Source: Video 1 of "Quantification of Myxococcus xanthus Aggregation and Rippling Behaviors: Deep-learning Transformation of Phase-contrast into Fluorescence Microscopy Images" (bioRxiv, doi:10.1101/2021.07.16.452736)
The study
The authors film the soil bacterium Myxococcus xanthus by phase-contrast and fluorescence microscopy, and train a neural network to convert the first kind of image into the second. Starving cells of this species can gather into multicellular aggregates called fruiting bodies.

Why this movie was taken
It is part of the comparison of the two real imaging methods, before any network is used. Cells of strain LS3908, which express tdTomato, were placed on starvation agarose (TPM with IPTG) at 32°C. The same field was imaged both ways every 60 s; the movie covers 360 to 1440 min of development. Judging from the matching paper figure, top left is contrast-normalised phase contrast and bottom left is normalised tdTomato fluorescence (brightness is used as a measure of local cell density). To the right of each is its automatic segmentation: white is called aggregate, black is the space between. Scale bar 200 µm. The cell density plated for this movie is not stated.

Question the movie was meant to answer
How do aggregates change over time, and how do the outlines extracted from the two kinds of image compare?

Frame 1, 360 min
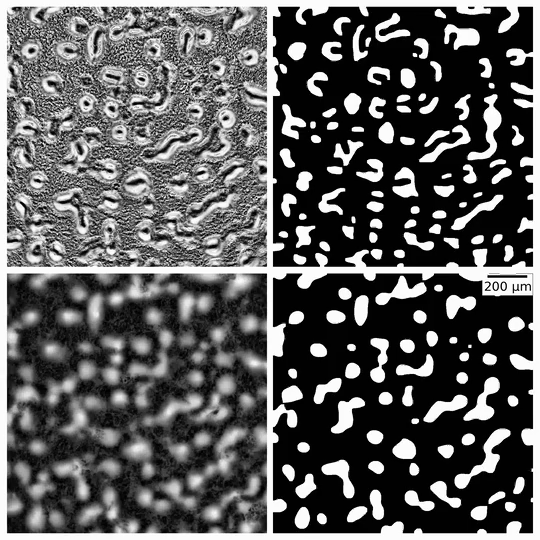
Starving *Myxococcus xanthus* cells have already gathered into dozens of aggregates, so the movie opens after aggregation has begun. Each aggregate is a crowd of rods several micrometres long, too small to resolve here. From other work, these cells glide using type IV pili and a second, adhesion-based motor, and the Frz system sets how often they reverse. Starvation triggers (p)ppGpp and then intercellular signals such as C-signal; cells make longer runs toward aggregates and slow inside them (PMC10654071), so mounds grow and some cells eventually become spores.

At 360 min the population looks unsettled. Compact, roundish aggregates, many about 60–100 µm across, sit among winding ridges up to about 400 µm long, which are probably streams or partly fused mounds that may yet round up, split or disperse. Weak tdTomato signal between them suggests that a thinner layer of cells remains there, a possible supply for growth.

tdTomato reports dense, filled centres where the phase outlines show crescents or paired fragments; those gaps come from the dark cores and bright halos of thick mounds, not from hollow aggregates. The experiment will follow which aggregates persist, and how far the two outlines agree.

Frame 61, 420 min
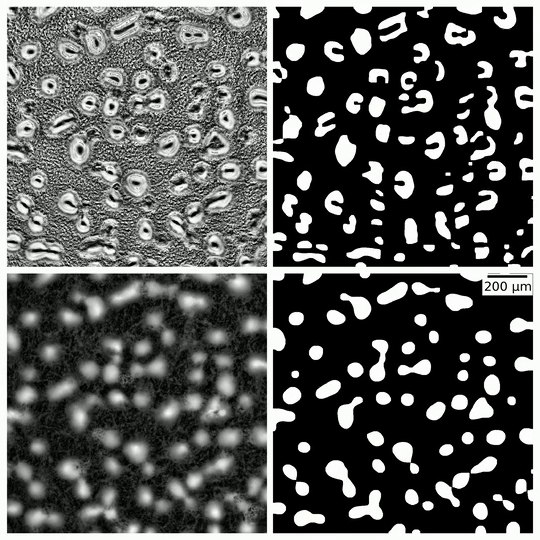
The aggregates are consolidating: irregular ridges pull in or break up into compact mounds, bearing out the guess that they were unfinished. The longest central ridge shortens from about 300 to roughly 110 µm, mostly within the first 30–40 min, and leaves a separate small mound at one end. The ridge system to its lower right divides into several mounds, while the branched aggregate left of centre becomes an oval. Fusion also occurs: two close neighbours near the upper edge and another pair at the lower edge become single elongated aggregates. A few tiny aggregates lose their tdTomato signal, so their cells probably dispersed or joined neighbours.

Ridge ends retreat at a few micrometres per minute, within reach of gliding cells, so inward-biased movement is plausible, though individual tracks are not visible. Stronger concentric halos suggest the mounds are getting taller. The phase outlines still fragment these mounds; tdTomato outlines keep them filled, but sometimes bridge close neighbours.

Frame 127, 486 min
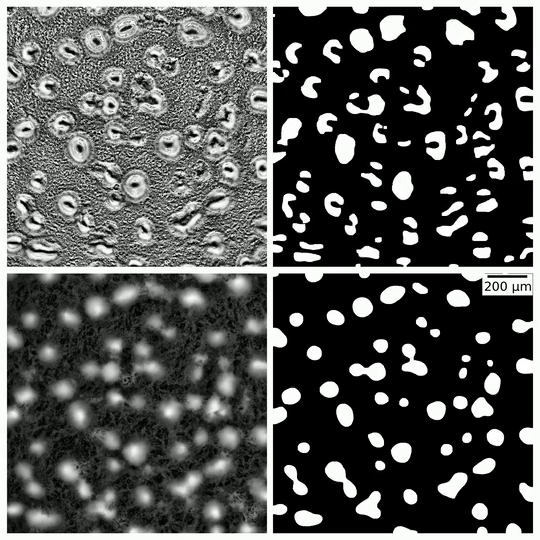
The population is coarsening: larger mounds persist and round up, while small neighbours shrink or vanish, so tdTomato outlines fall from about 64 to 54. Left of centre, an elongated mound about 140 µm long becomes nearly round, about 95 µm across, mostly within the first 30 min, and the big oval below it loses its side arm. Probably cells at the ends keep moving inward while dense packing slows those inside. Two adjacent mounds at lower right fuse around 446–464 min into one still-lopsided aggregate.

Several of the smallest tdTomato patches fall below the outline threshold, and the one just below centre shrinks to a remnant. In other work, smaller aggregates disperse more often, and cells near them move for longer when heading away (PMC10654071). The lost cells probably rejoin the thin layer, whose mesh of dark gaps is now more evident, but normalisation prevents a direct cell count.

Phase outlines now fill two large upper mounds as they round up. Elsewhere, repeated switches between crescent and filled outlines reflect optics, and some tdTomato bridges appear between close mounds without clear fusion.

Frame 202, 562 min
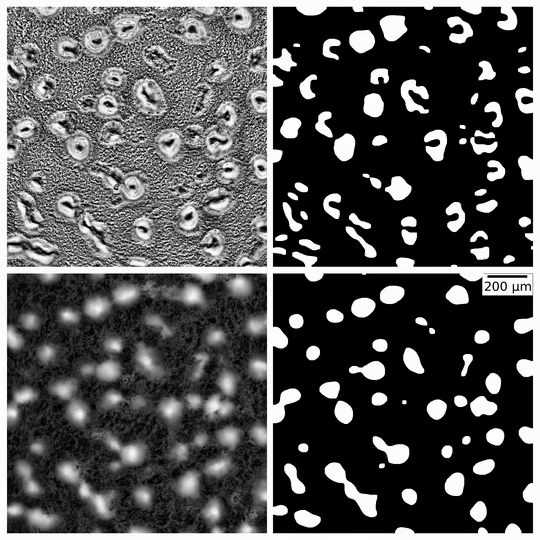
Coarsening continues by fusion and by loss of weak aggregates, and tdTomato outlines fall from about 54 to 45. Above centre, two adjacent mounds become one: a tdTomato saddle fills by about 500 min, then the joined mass tightens into an oval roughly 150 µm long. The large mound below centre starts to take in a separate, weaker mound at its upper left: the two come into contact around 540 min, and by 562 min the weaker one is drawn out as a tail pointing into the larger. The lopsided product of the earlier lower-right fusion also rounds up steadily, from about 165 to 125 µm long, so remodelling outlasts contact. At lower left, a branched mound and its small neighbour join into a diagonal ridge.

Elsewhere exchange looks unequal. Left of centre, one of a close pair dwindles while its partner stays bright, suggesting local cell transfer, although dispersal into the thin layer would look similar. The faint aggregate near the upper edge drops below threshold, and the irregular pair beneath it dims and loses its bright phase rim, probably as cells leave and it flattens.

tdTomato still bridges mounds that phase separates, as at the left edge. One large upper mound's phase outline reverts from filled to crescent, so filling is not a reliable sign of maturation.

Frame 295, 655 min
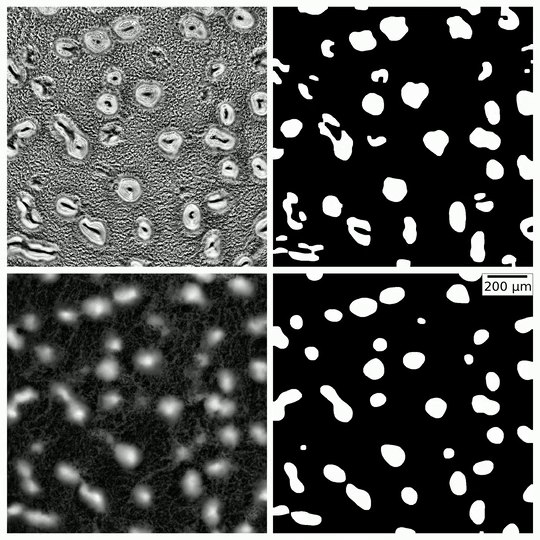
Established aggregates are tightening as weak ones disappear: tdTomato outlines fall from roughly 45 to 40. The fused oval above centre becomes nearly round, about 100 µm across, by 609–624 min, then begins to lengthen slightly. The diagonal lower-left ridge pulls in to roughly 170 µm. The large mound below centre finishes absorbing its upper-left neighbour by about 640 min; the neighbour's tail shortens into it, which is good evidence of local cell capture. Its other small satellite simply fades.

Left of centre, two mounds make contact around 577–593 min and remain a dumbbell at 655 min, although the tdTomato dip between them is filling, so contact does not guarantee quick rounding. Both imaging methods show this link. In the lower-left corner two more mounds are knitting into one ridge. By contrast, the tdTomato bridge between the mound beside the diagonal ridge and that ridge opens, suggesting only cells or blur between them.

The weak member of the left-of-centre pair and the small mound beside the two-lobed right-hand aggregate lose their outlines. The curved patch at upper right shrinks to a remnant. For these, dispersal and capture by neighbours both remain possible.

Many phase outlines are now filled, probably because compact mounds have smoother, continuous rims, though some still flip. Agreement with tdTomato therefore improves as the mounds consolidate.

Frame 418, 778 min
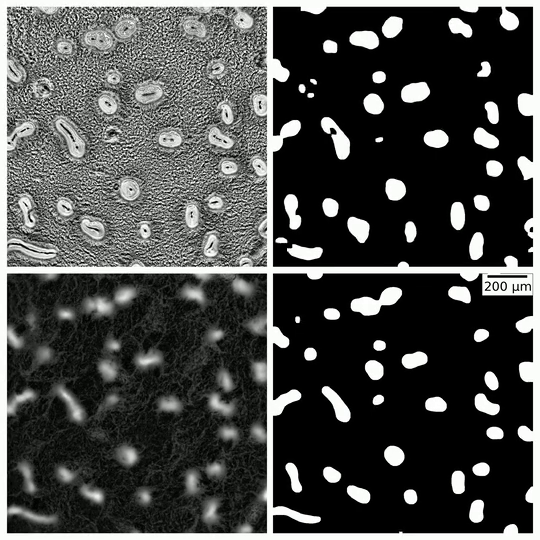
Mounds are now contracting where they stand while the weakest dissolve. Between 655 and 778 min the large mounds lose roughly a fifth of their area in both tdTomato and phase outlines, so this is a real narrowing of the mounds. Cells may be packing higher, leaving for the thin layer or lysing; the movie cannot separate these. Of about 40 tdTomato outlines at 655 min, four tiny ones vanish by about 705 min. The upper-left mound shrinks to a remnant, and the weak mound just left of centre keeps only a speck of phase outline. Their cells probably rejoin the thin layer, although uptake by neighbours cannot be excluded.

Fusion also goes on. In the lower-left corner two mounds become one long ridge with a continuous core, and the tdTomato dip between them keeps filling. The left-of-centre dumbbell loses its waist within 40–60 min yet stays over 200 µm long, so its parts have merged without drawing in the ends. The mound above centre keeps elongating, to about 135 µm, and its lower-right neighbour becomes oval. This corrects my earlier emphasis on rounding: shape is not moving one way. Circulating or locally aligned cells might stretch a mound, but that is a guess.

Near the upper edge, tdTomato outlines bridge two mounds lastingly from about 712 min, but the signal between them does not rise and phase still shows separate rims, suggesting contact or blur rather than fusion. Most phase outlines elsewhere now match tdTomato well.

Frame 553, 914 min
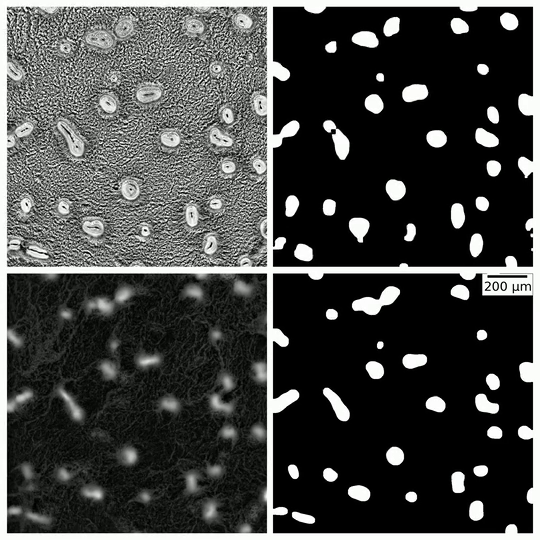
Weak aggregates continue to dissolve, long ones now break up as well, and the survivors keep contracting. The large mounds lose a further 12–16% of their area in both tdTomato and phase, while their centres hardly move. The mound just left of centre loses its tdTomato outline by about 810 min, the upper-left remnant by about 864 min, and a tiny upper-left speck by about 792 min; a patch at the upper-right edge shrinks to a sliver. Two small survivors, one above centre and one at upper right, shrink, the first from about 60 to 35 µm, so they may follow.

The fused ridge in the lower-left corner reverses course. The tdTomato dip between its two halves keeps filling until about 820 min, then deepens, and the ridge divides into two mounds around 900 min, close to where they had joined. The mound above it loses its lower lobe between roughly 868 and 914 min, halving from about 150 to 75 µm. Cells probably leave thin necks and lobes, where fewer neighbours hold them, for denser parts or the surrounding layer; joining is therefore not permanent.

The left-of-centre dumbbell tapers at its upper end; phase cuts its outline there, but tdTomato stays continuous, so it has not split. Where outlines persist, the two methods now agree about as well as at any time so far.

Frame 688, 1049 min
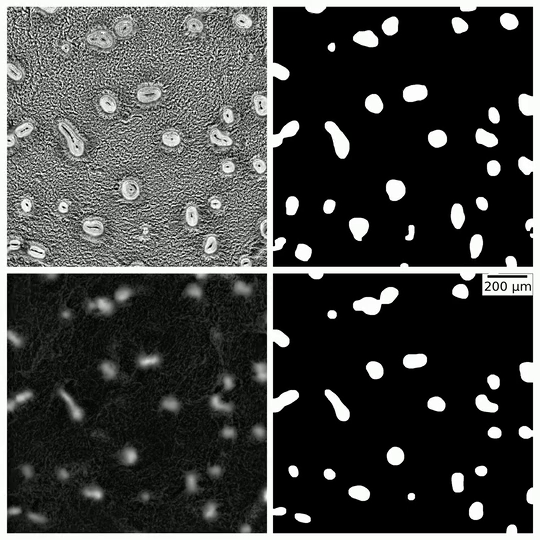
The aggregate population is nearing a stable set: contraction of the large mounds slows, to about 10% of area in tdTomato and only 3% in phase, while the weakest keep dissolving. Both small survivors flagged earlier are now gone. The one above centre loses its phase outline by 936 min and its tdTomato outline by about 975 min; the upper-right one follows the same order, by about 982 and after 1026 min. Losing the phase rim first suggests that a mound flattens before its excess cells fully spread out. Neither has a close neighbour that visibly grows, which favours dispersal into the thin layer over capture.

The next candidates are a small upper-left mound and one low in the field near its midline, which shrink in tdTomato from about 60 to 40–48 µm. The elongated mound left by the split corner ridge shortens from about 125 to 90 µm in tdTomato, so it is compacting rather than dividing again. The left-of-centre dumbbell remains one body.

The thin layer's tdTomato mesh fades more than the mounds do. Normalisation scales whole frames, so this difference suggests that the layer is losing cells or reporter relative to the mounds. Large mounds may be held by packing, matrix or early sporulation, none of which is visible here.

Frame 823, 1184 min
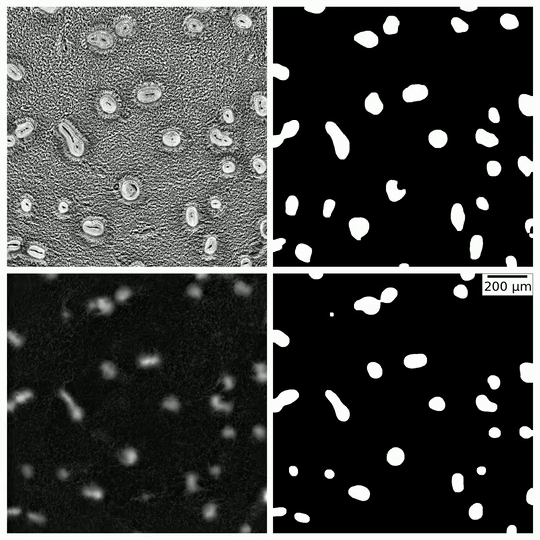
The population has almost settled: the large mounds, including the left-of-centre dumbbell, keep their places and shapes, and only the weakest still dissolve. Both flagged candidates follow that course. The small mound low on the midline drops below the tdTomato threshold between about 1116 and 1139 min and loses its last phase fragment after 1162 min. Its tdTomato spot stays compact as it dims and never visibly spreads, so where its signal goes is not shown: cells may leave a few at a time, lyse or lose reporter. The upper-left one loses its phase outline after about 1139 min and keeps only a tdTomato speck. The two outlines therefore disappear in either order, so my earlier inference that the phase rim goes first as mounds flatten does not hold generally.

The two methods now begin to disagree about size. Large mounds shrink by about 6% of area in tdTomato but enlarge by about 4% in phase, and three small mounds across the lower part lose roughly 15–40% in tdTomato while their phase outlines hold or grow. A faint second halo strengthens outside their bright phase rims, which stay about as wide, so the phase gain is probably optical. Slow cell loss, compaction or fading reporter could each explain the tdTomato loss. The notch opening in the phase outline below centre is optical, since tdTomato stays filled. Survivors are probably held by packing and matrix; spores cannot be resolved.

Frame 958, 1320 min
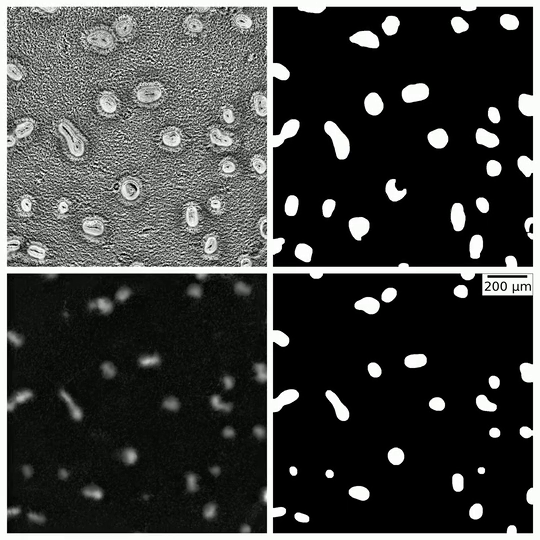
The aggregates have essentially stopped rearranging: every sizeable mound keeps its place and shape, and no new fusion or split is evident. The only tdTomato outline lost is the upper-left speck, gone by about 1206 min, which completes that mound's slow dissolution.

The paired mounds near the upper edge separate in tdTomato at about 1245 min, after a narrow neck dims, while their phase rims stay distinct throughout. This weakens the case for fusion: the bridge was probably blur or a few intervening cells.

What still changes is the signal. Nearly all mounds narrow in tdTomato, the large ones by about 8% in area, while most of their phase outlines enlarge by about 9%, so the two methods drift apart although the pattern is fixed. The small lower-right mound is an extreme case, losing about a third of its tdTomato area as its phase outline grows. The thin layer's tdTomato mesh becomes fainter still, although its phase texture persists, so cells or their remains are probably still there. Lysis, reporter loss or bleaching could each contribute; in other work about 60% of starving cells die during development (PMC6791715). Dimming fits better than dissolution for mounds whose phase rims stay intact. Sporulation, usually placed after aggregation is complete, at about 24 h (PMC6791715), could later help lock mounds in place, but this movie cannot show it.

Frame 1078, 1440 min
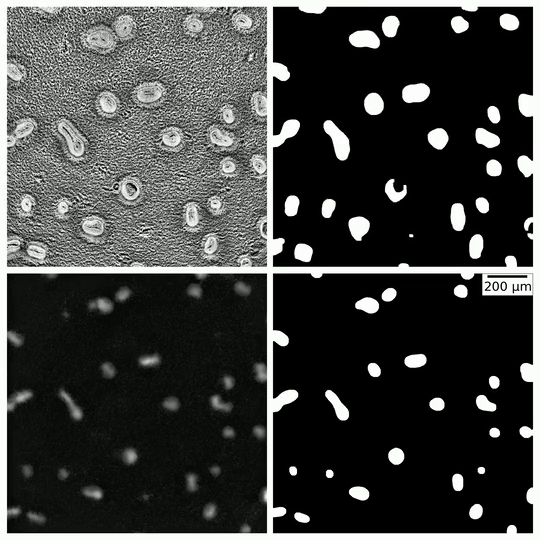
The population now holds a stable pattern. Over these two hours no sizeable mound moves, fuses, splits or disappears, and the dumbbell is still undivided and unrounded. Aggregates have therefore settled into several shapes, probably because packing, matrix and perhaps the start of sporulation stop cells rearranging. This is a guess, since neither motility nor spores can be resolved.

The paired mounds near the upper edge stay separate in tdTomato, further supporting blur or intervening cells over fusion. From about 1360 min a speck persists in the phase outline low in the field, exactly where the small midline mound dissolved. A faint, compact tdTomato spot has stayed there and now holds steady, so a residue of clustered cells probably remains; with no tdTomato growth, it is not convincing evidence of a new aggregate.

About 27 tdTomato outlines remain of roughly 45 at 562 min, so development here pruned many aggregates to fewer lasting ones. Both methods still find nearly all survivors, but they agree less on size: tdTomato outlines lose another 6% of area and phase outlines gain about 4%, so phase now draws almost every mound larger, small ones several-fold, and leaves the central mound falsely notched. The bright rims hardly widen, so the growth probably comes from halos rather than from added cells.

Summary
Starving *Myxococcus xanthus* cells glide and crowd into mounds. In other work, reversal control and intercellular signals lengthen runs toward aggregates and slow cells inside them (PMC10654071). Here the population opened with about 70 tdTomato outlines, including unfinished ridges, at 360 min. By about 490 min most ridges had retracted or broken into compact mounds, probably by inward-biased movement. Between about 420 and 660 min neighbours fused, one mound below centre visibly absorbed another, and small aggregates faded, lowering the count to roughly 45 at 562 min and 40 at 655 min. Dissolution of weak mounds then dominated. From 655 to 914 min the large survivors also contracted, losing roughly 30% of their area in both outlines without moving far. A corner ridge formed by fusion around 650 min split again at about 900 min, and the mound above it lost a lobe. By about 1200 min the pattern was nearly fixed, and about 27 outlines remained at 1440 min, including an undivided dumbbell. Packing, matrix and the start of sporulation may hold the survivors, but cell movement and spores are not resolved.

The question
Largely answered for this field. The change over time is clear: consolidation and fusion early (360–562 min), loss of the weakest mounds with contraction of the rest next (562–1184 min, contraction mostly by 914 min), then a fixed pattern (1184–1440 min). Outline agreement rises and then falls. At 360 min phase breaks thick mounds into crescents or fragments, while tdTomato fills them but sometimes bridges neighbours; overlap (Dice score) is only about 0.4. It reaches about 0.8 by 778 min and peaks near 0.84 around 900 min, as mounds become compact. It then declines to about 0.68 at 1440 min, although both methods still find nearly every survivor, because tdTomato outlines keep shrinking while phase outlines grow after about 1050–1100 min. The phase growth follows a second halo outside rims of steady width, so it is probably optical. Neither is ground truth: phase follows optical edges, and tdTomato mixes density, reporter level, blur and frame-by-frame scaling. One field cannot give a general accuracy.

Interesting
First, joined mounds follow different fates. The left-of-centre dumbbell loses its waist but never rounds, the corner ridge fuses and then splits, and the round mound above centre elongates by 778 min. Aligned or circulating cells might oppose rounding until packing locks the shape. The shapes are certain, the cause a guess; sparse labelling to track cells inside mounds would test it.

Second, size foretells fate. Of the outlines at 562 min, nearly all those under about 60 µm across are later lost, those over about 90 µm persist or merge, and both fates occur between. In other work dispersal follows relative size rather than a fixed threshold, with cells near small aggregates moving longer when heading away and neighbours mattering little (PMC10654071). Several small mounds here vanish without visible growth nearby, which fits dispersal, but one tdTomato spot only dims in place, so lysis or reporter loss is possible too. Photoconverting cells in weak mounds would show their destination.

Third, tdTomato fades in the thin layer between 778 and 1440 min, proportionately more than in the mounds, while phase texture persists. Because scaling acts on whole frames, scaling alone is unlikely to explain that difference. Reporter loss, lysis or bleaching could; in other work about 60% of starving cells die during development (PMC6791715). Raw intensities, an unilluminated control, a second constitutive reporter, a membrane-integrity dye and spore counts would separate these.

